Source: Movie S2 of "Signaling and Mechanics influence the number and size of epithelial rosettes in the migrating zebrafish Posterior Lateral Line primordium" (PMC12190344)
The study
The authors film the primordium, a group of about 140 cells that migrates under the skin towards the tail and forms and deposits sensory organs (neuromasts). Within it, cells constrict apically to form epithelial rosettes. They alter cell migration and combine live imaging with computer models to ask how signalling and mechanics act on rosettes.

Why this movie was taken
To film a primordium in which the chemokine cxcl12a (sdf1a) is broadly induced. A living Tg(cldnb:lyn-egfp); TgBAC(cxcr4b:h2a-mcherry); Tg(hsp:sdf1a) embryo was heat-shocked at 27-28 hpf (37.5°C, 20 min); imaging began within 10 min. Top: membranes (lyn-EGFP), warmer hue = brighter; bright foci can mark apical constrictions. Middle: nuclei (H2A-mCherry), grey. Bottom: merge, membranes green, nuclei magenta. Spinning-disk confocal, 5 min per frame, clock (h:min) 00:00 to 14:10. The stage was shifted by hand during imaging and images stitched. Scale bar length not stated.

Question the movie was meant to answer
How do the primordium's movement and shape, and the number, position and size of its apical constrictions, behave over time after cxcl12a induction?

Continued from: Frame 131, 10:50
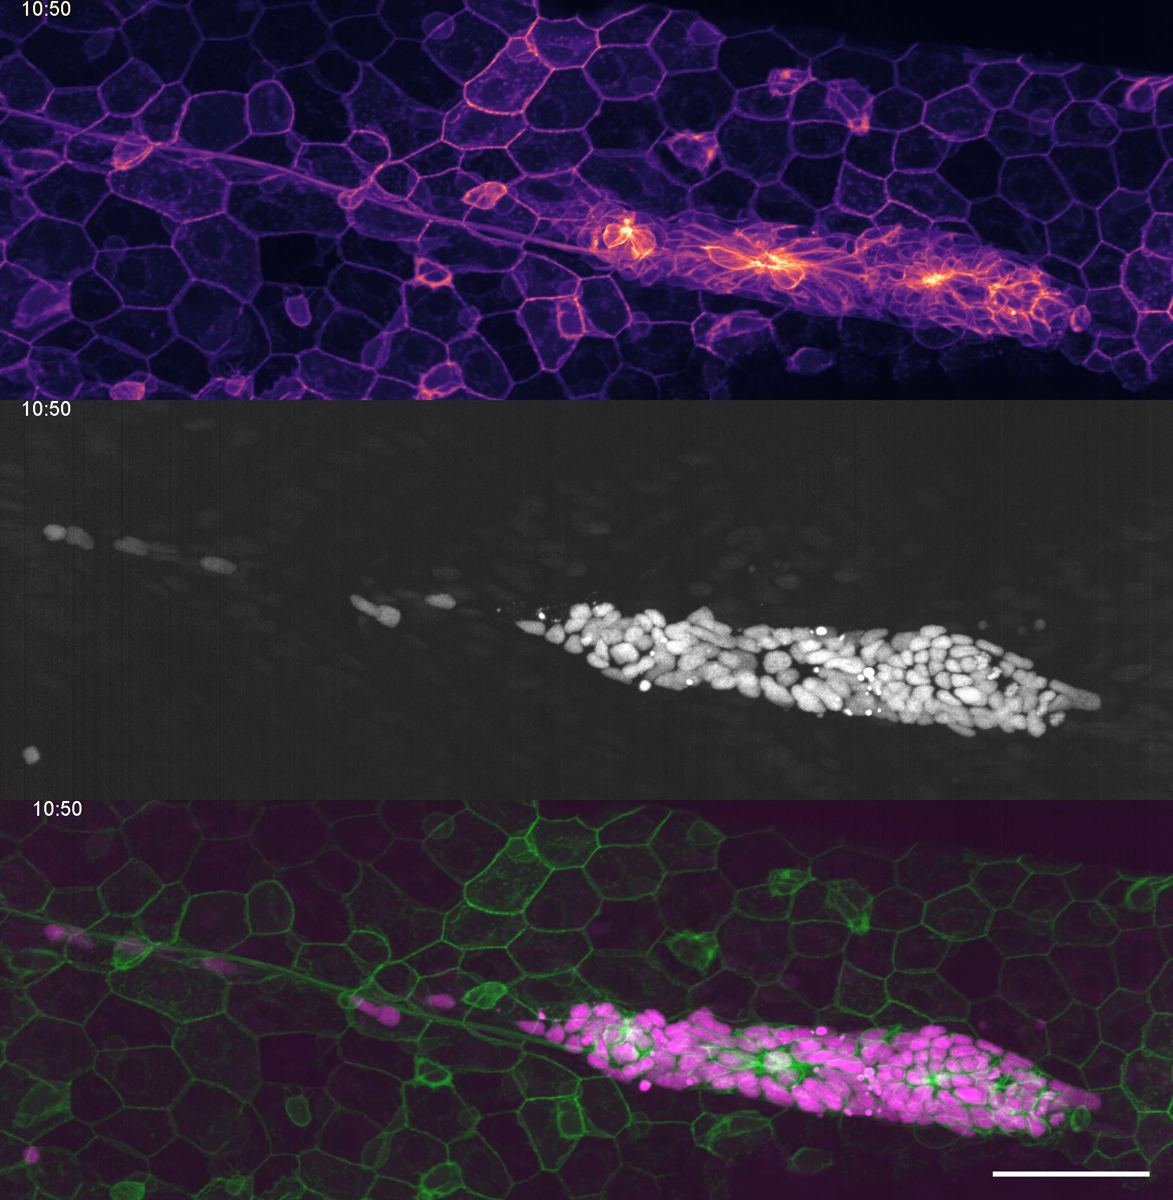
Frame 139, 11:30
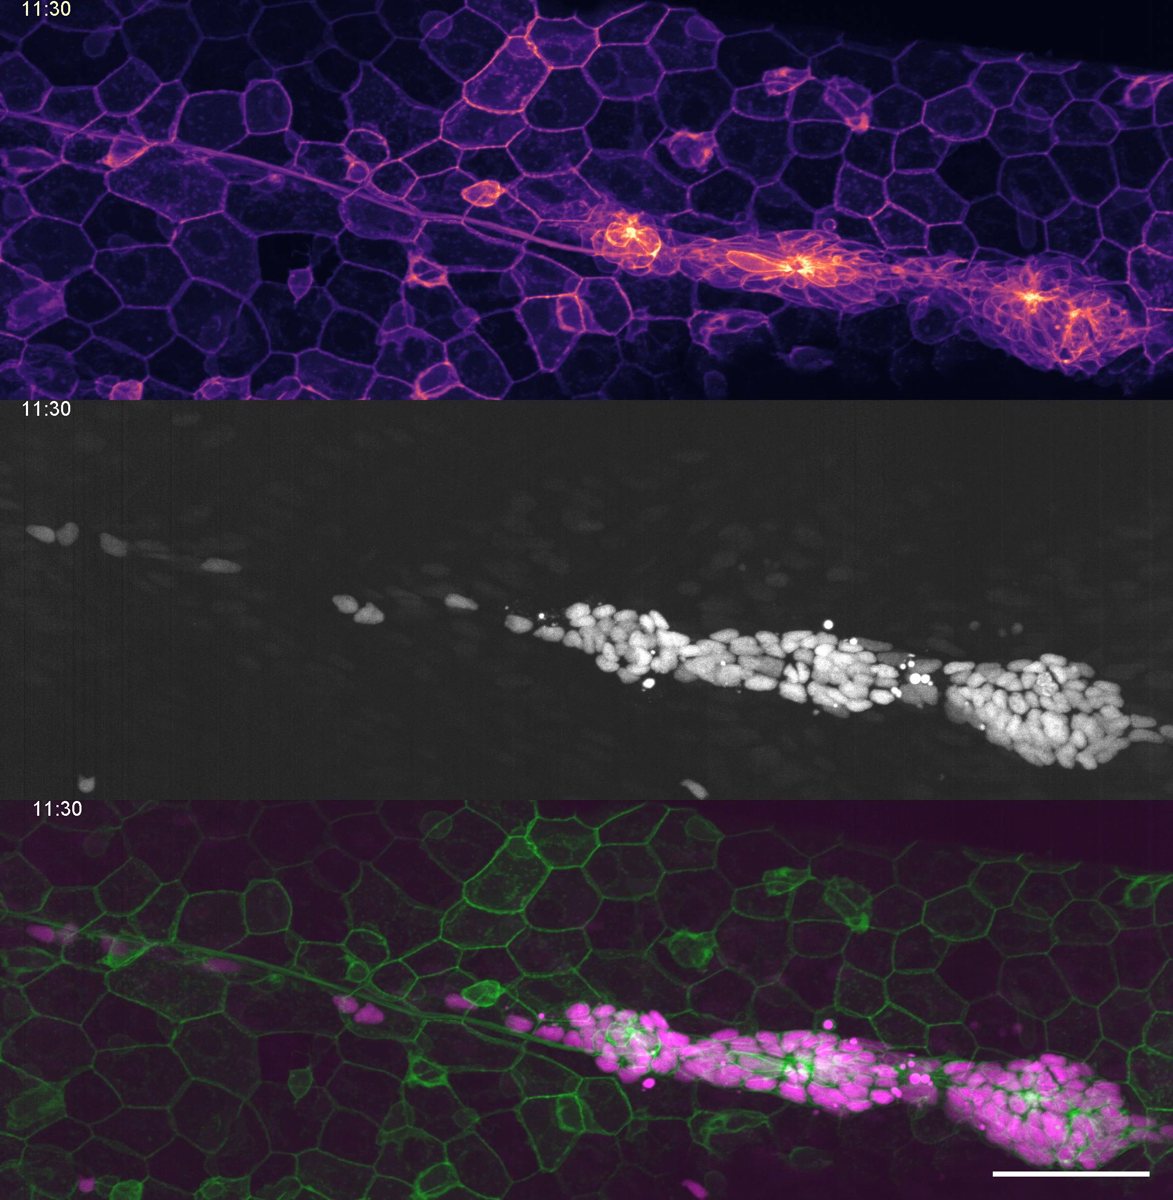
The primordium is breaking up into rosette-centred groups as its front outruns the rest. Relative to the skin, the front rosette advances about three times as far as the middle one, about as fast as the whole front did in the first half hour, and the rear rosette barely moves. A waist between front and middle appears by about 11:05 and thins to a few stretched cells by 11:30, with lyn-EGFP membranes still bridging it. A milder waist forms behind the middle rosette. My earlier emphasis on rear deposition was too narrow, because the weakest link is now behind the front group. Compact H2A-mCherry fragments collect in the waist. The study's wild-type control forms a similar waist, with dying-looking nuclei and fragments, when it sheds its trailing group, so this break may be ordinary deposition happening farther forward and at two places almost together. Leader traction probably helps to thin the link; cell death may weaken it, or debris may simply gather there.

All three apical constrictions hold, and membranes converge on a possible fourth focus ahead of the front rosette. A cell beside the middle focus aligns its chromosomes by 11:05 and separates them by 11:15, without dispersing that rosette.

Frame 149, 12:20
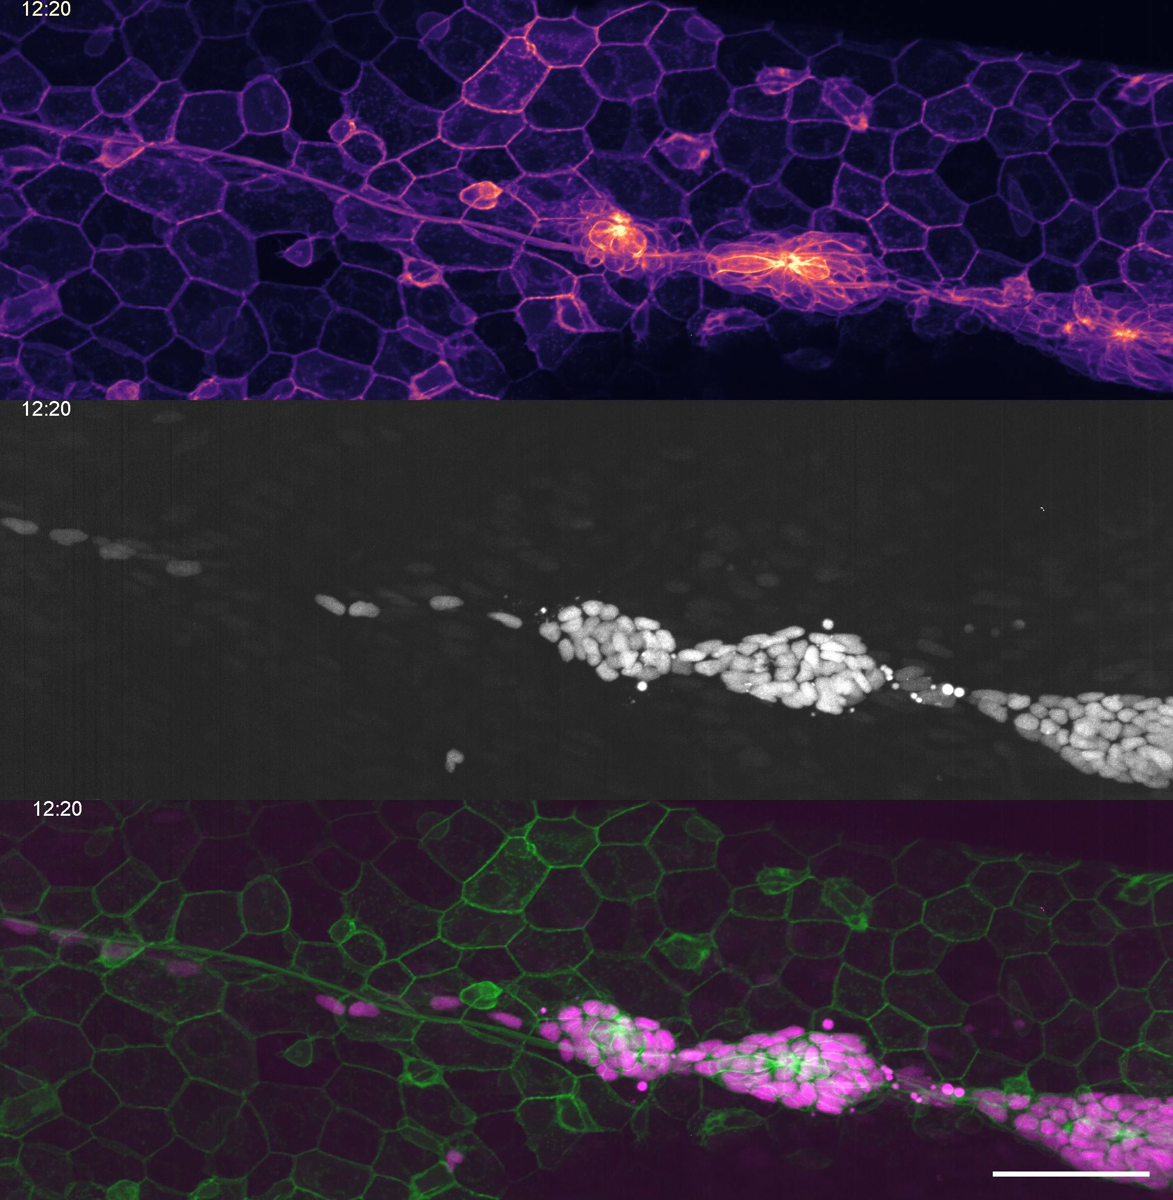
The primordium has now split into three rosette-centred groups joined by thin strands, with only the front one still migrating. The front rosette keeps moving tailward until its leading half leaves the field, so the possible fourth focus cannot be counted. The middle and rear rosettes make no tailward progress relative to the skin, and chain cells behind them drift slightly rearward. Both stalled groups look like deposited proneuromasts, supporting my earlier reading of the rear rosette, although they form almost together rather than being shed in turn.

As the links thin, the middle group draws in its ends and becomes more compact, probably because cohesion wins once leader traction falls. The front bridge retains lyn-EGFP membranes, a few dim nuclei and bright fragments; surviving cells there may become interneuromast cells. Both apical constrictions persist without the moving front, so maintaining them does not require ongoing migration.

Solitary H2A-mCherry cells wander rapidly nearby, probably cxcr4b-expressing leukocytes, but none visibly engulfs debris.

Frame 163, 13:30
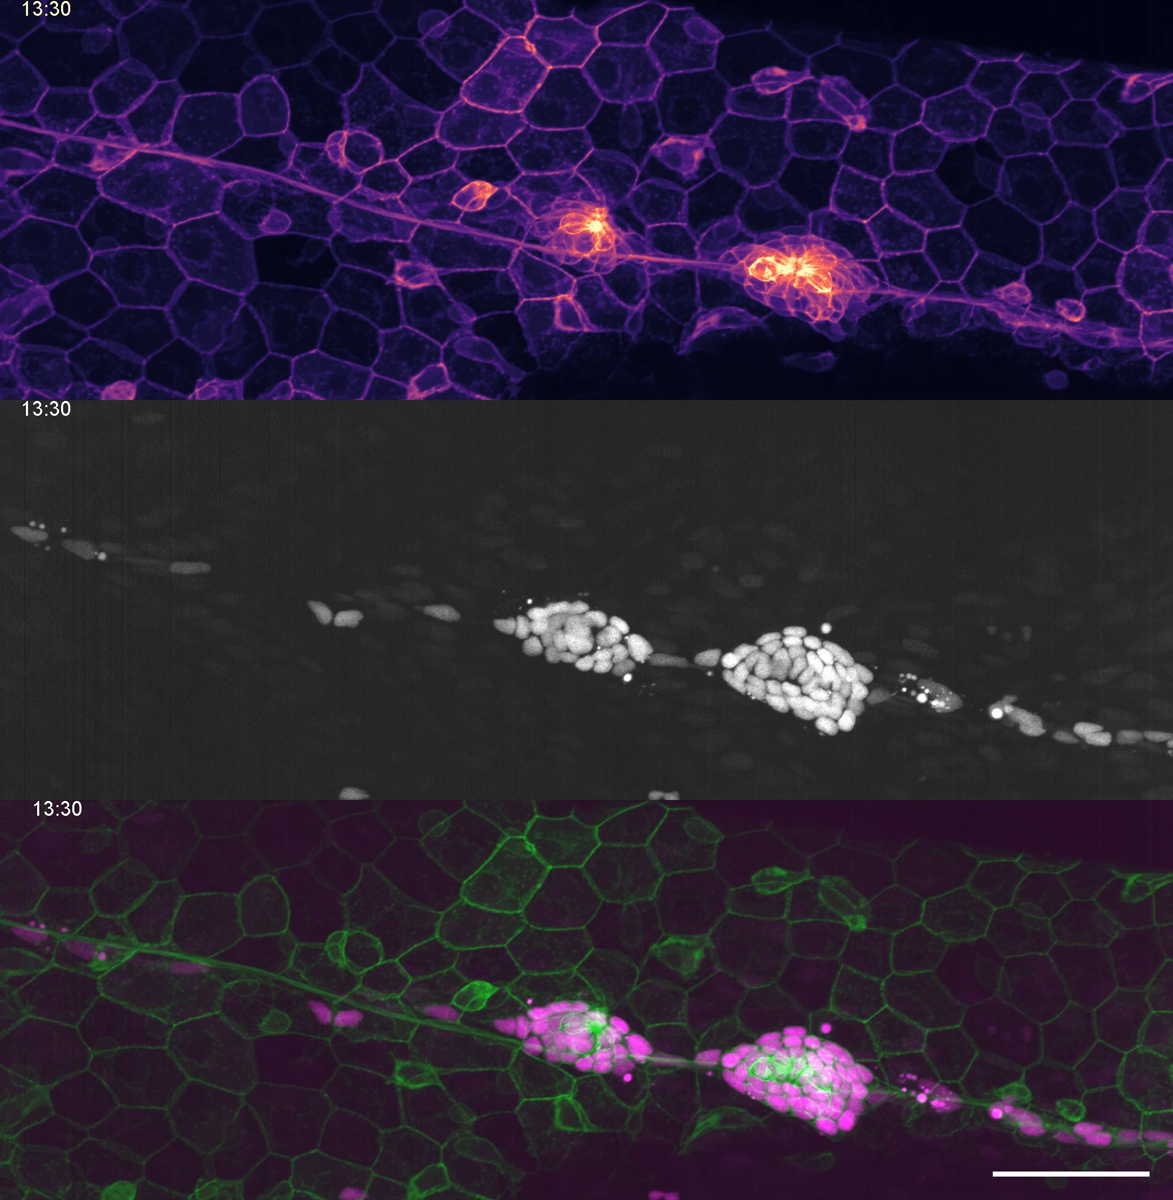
The front group has migrated out of view, leaving an interneuromast-like chain of single cells behind the two stationary rosettes. Its body departs by about 13:05 and the trailing nuclei spread into single file, so the surviving front fragment keeps its traction after detaching. That further supports recovered Cxcl12a guidance.

Freed from that pull, the middle group rounds up and its long axial membranes shorten into a more radial array, supporting the earlier tension reading. The longest of them, a brightly outlined cell stretched rearward from the apical focus, shortens step by step into a rounded ring beside the focus. No condensed chromosomes appear at it, so this is probably elastic relaxation of a central rosette cell rather than mitotic rounding. The rear group keeps its sharp focus but slips rearward relative to the skin, widening the gap to the middle group, where a single stretched nucleus remains. The straight lyn-EGFP line through both groups is probably lateral line nerve, so part of the "bridging membranes" I described may have been axons.

Small H2A-mCherry fragments now cluster around a dim nucleus ahead of the middle group, suggesting engulfment by a neighbour or that cell's own fragmentation. Fragments also appear along the older chain.

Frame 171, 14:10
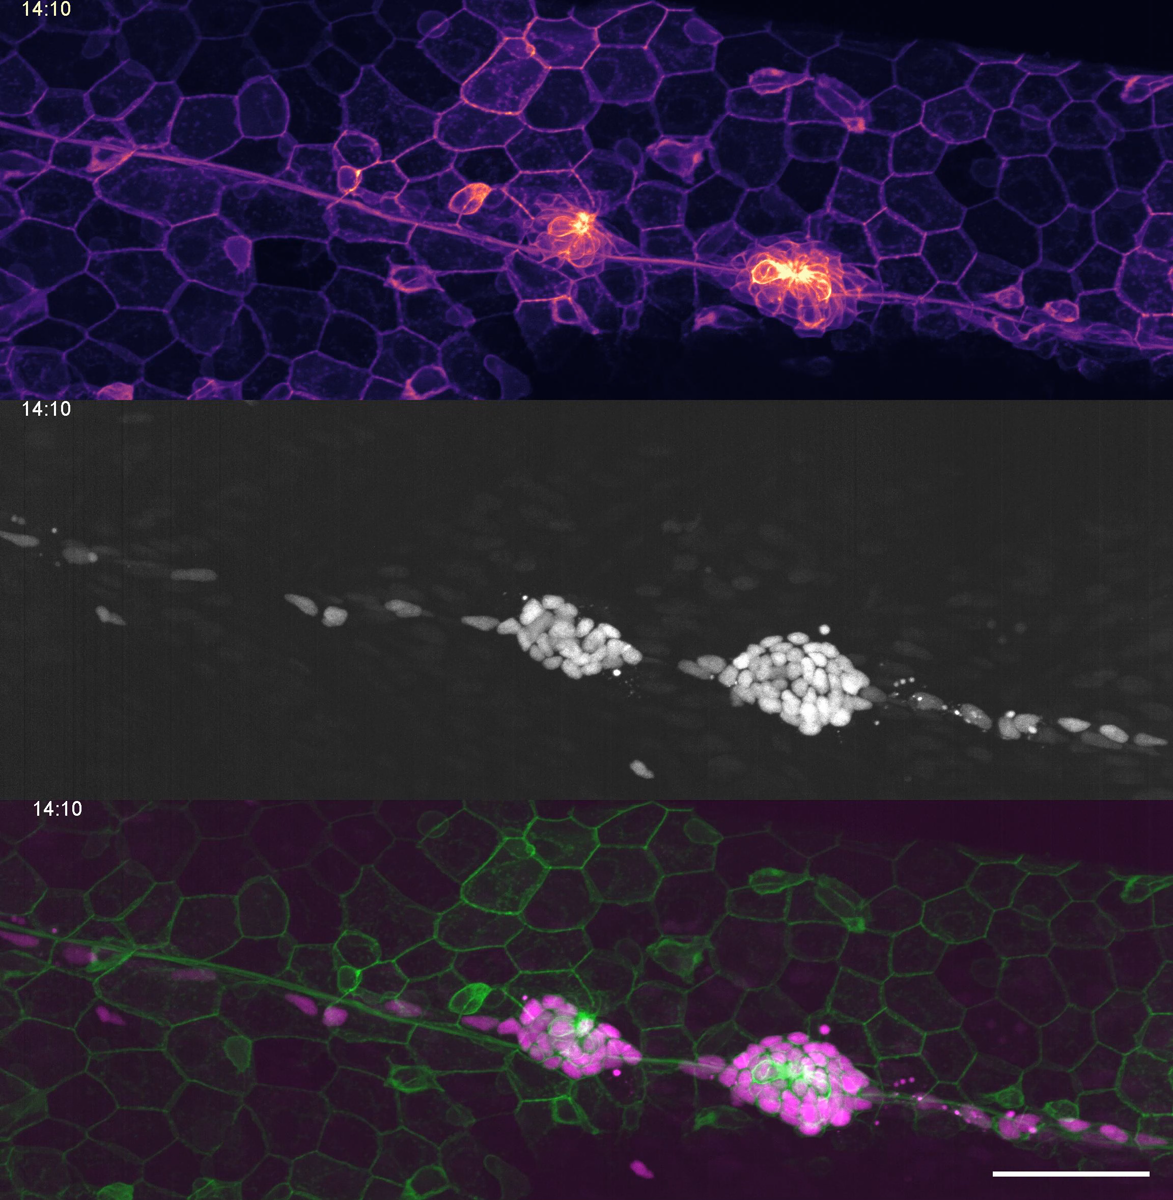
The two stranded groups are settling as separate proneuromasts, with no renewed tailward migration. The middle group draws in its ventral bulge and becomes rounder. The rear group stays compact but creeps slightly rearward relative to the skin. The link between them breaks down further as its stretched nucleus moves up against the middle group, leaving mainly the probable nerve to span the gap. Chain cells just behind the rear group also move rearward, showing that they are still motile.

Each group keeps its apical constriction, so rosettes outlasted both the stall and the break-up. With the group no longer stretched, the middle rosette's bright apical area is the largest of the film. The ring beside it persists, about as large as a nucleus and with nuclear signal inside its outline, which fits a specialised central cell such as a hair cell progenitor better than an open lumen, though no fate marker is present.

Ahead of the middle group, nuclei space out more evenly while the H2A-mCherry fragments disperse along them, perhaps through uptake by neighbours. Probable leukocytes pass close by, but none visibly engulfs debris.

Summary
The primordium normally moves tailward as its leaders follow Cxcl12a through Cxcr4b, while trailing cells constrict apically into rosettes. In this embryo, migration continued steadily for about half an hour after cxcl12a induction, at some two-thirds of the wild-type control's pace. The front then stalled, the rear closed up, and by 02:15 the cluster was short and broad. Until about 07:45 it crept as a whole at roughly a sixth of its starting speed and changed shape, with leaders probing in different directions, probably because excess ligand masked the gradient.

Divisions continued and a few cells apparently died, yet three apical constrictions persisted. From 07:45 the front drew away and by 09:20 the whole group was moving. This probably reflects recovery of guidance as ligand fell, although neither was measured. Leaders then outran the rear, stretching the body into a spindle by 10:50 and into three linked, rosette-centred groups by 12:20. The front group migrated out of view, leaving two rounded, proneuromast-like groups. Each still had its apical constriction at 14:10.

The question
Largely answered for this embryo. Movement and shape are clear: arrest and compaction (02:15, 03:35), front advance (08:30), then stretching and separation (11:30, 14:10). Number: two sharp foci and a diffuse front patch at 00:00, a transient extra focus that merged into the middle rosette by 00:55, and three distinct foci by 02:15. These persisted until the front one left view; a possible fourth appeared at 11:30. Position: the foci moved with their cells. The spacing of the rear and middle rosettes more than halved by 03:35, then widened about threefold by 11:30. Size: the middle rosette's bright apical area grew about eightfold from 00:30 to 03:35, partly through that merger, shrank by more than half while the group was stretched (09:20 to 11:30), and enlarged again once it stood free. Overlapping membranes and a display that saturates limit this measure. Compaction therefore went with a larger central rosette, and rosettes survived loss of directed migration. The wild-type control covers only three and a half hours, and one embryo without a heat-shock-only control cannot establish cause or variability.

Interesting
1. The front group broke away at a waist containing H2A-mCherry fragments (11:30), leaving two groups almost together. The wild-type control shows a similar waist with fragments when it sheds its trailing group, so the break may be delayed ordinary deposition, and the debris is not special to induction. Whether cell death weakens the link or follows from it is unknown. Laser cutting, a caspase reporter and caspase inhibition could separate these.

2. A bright lyn-EGFP loop beside the middle focus, stretched along the migration axis at 11:30, shortens continuously into a nucleus-sized ring by 13:30 and persists at 14:10 without dividing. It is probably one central rosette cell relaxing after the pull ends, perhaps a hair cell progenitor. I am fairly confident that it is the same structure and unsure of its fate. An atoh1a reporter, a ZO-1 marker and optical sections would test this.

3. From about 11:30 the rear group slipped rearward by about a third of a scale bar, while the skin over it stayed still and the middle group held its place. Elastic recoil, pulling by chain cells or residual ligand attraction could explain it. I am confident of the movement and unsure of the cause. Cutting the chain, and imaging a Cxcr4b signalling sensor, could distinguish these.

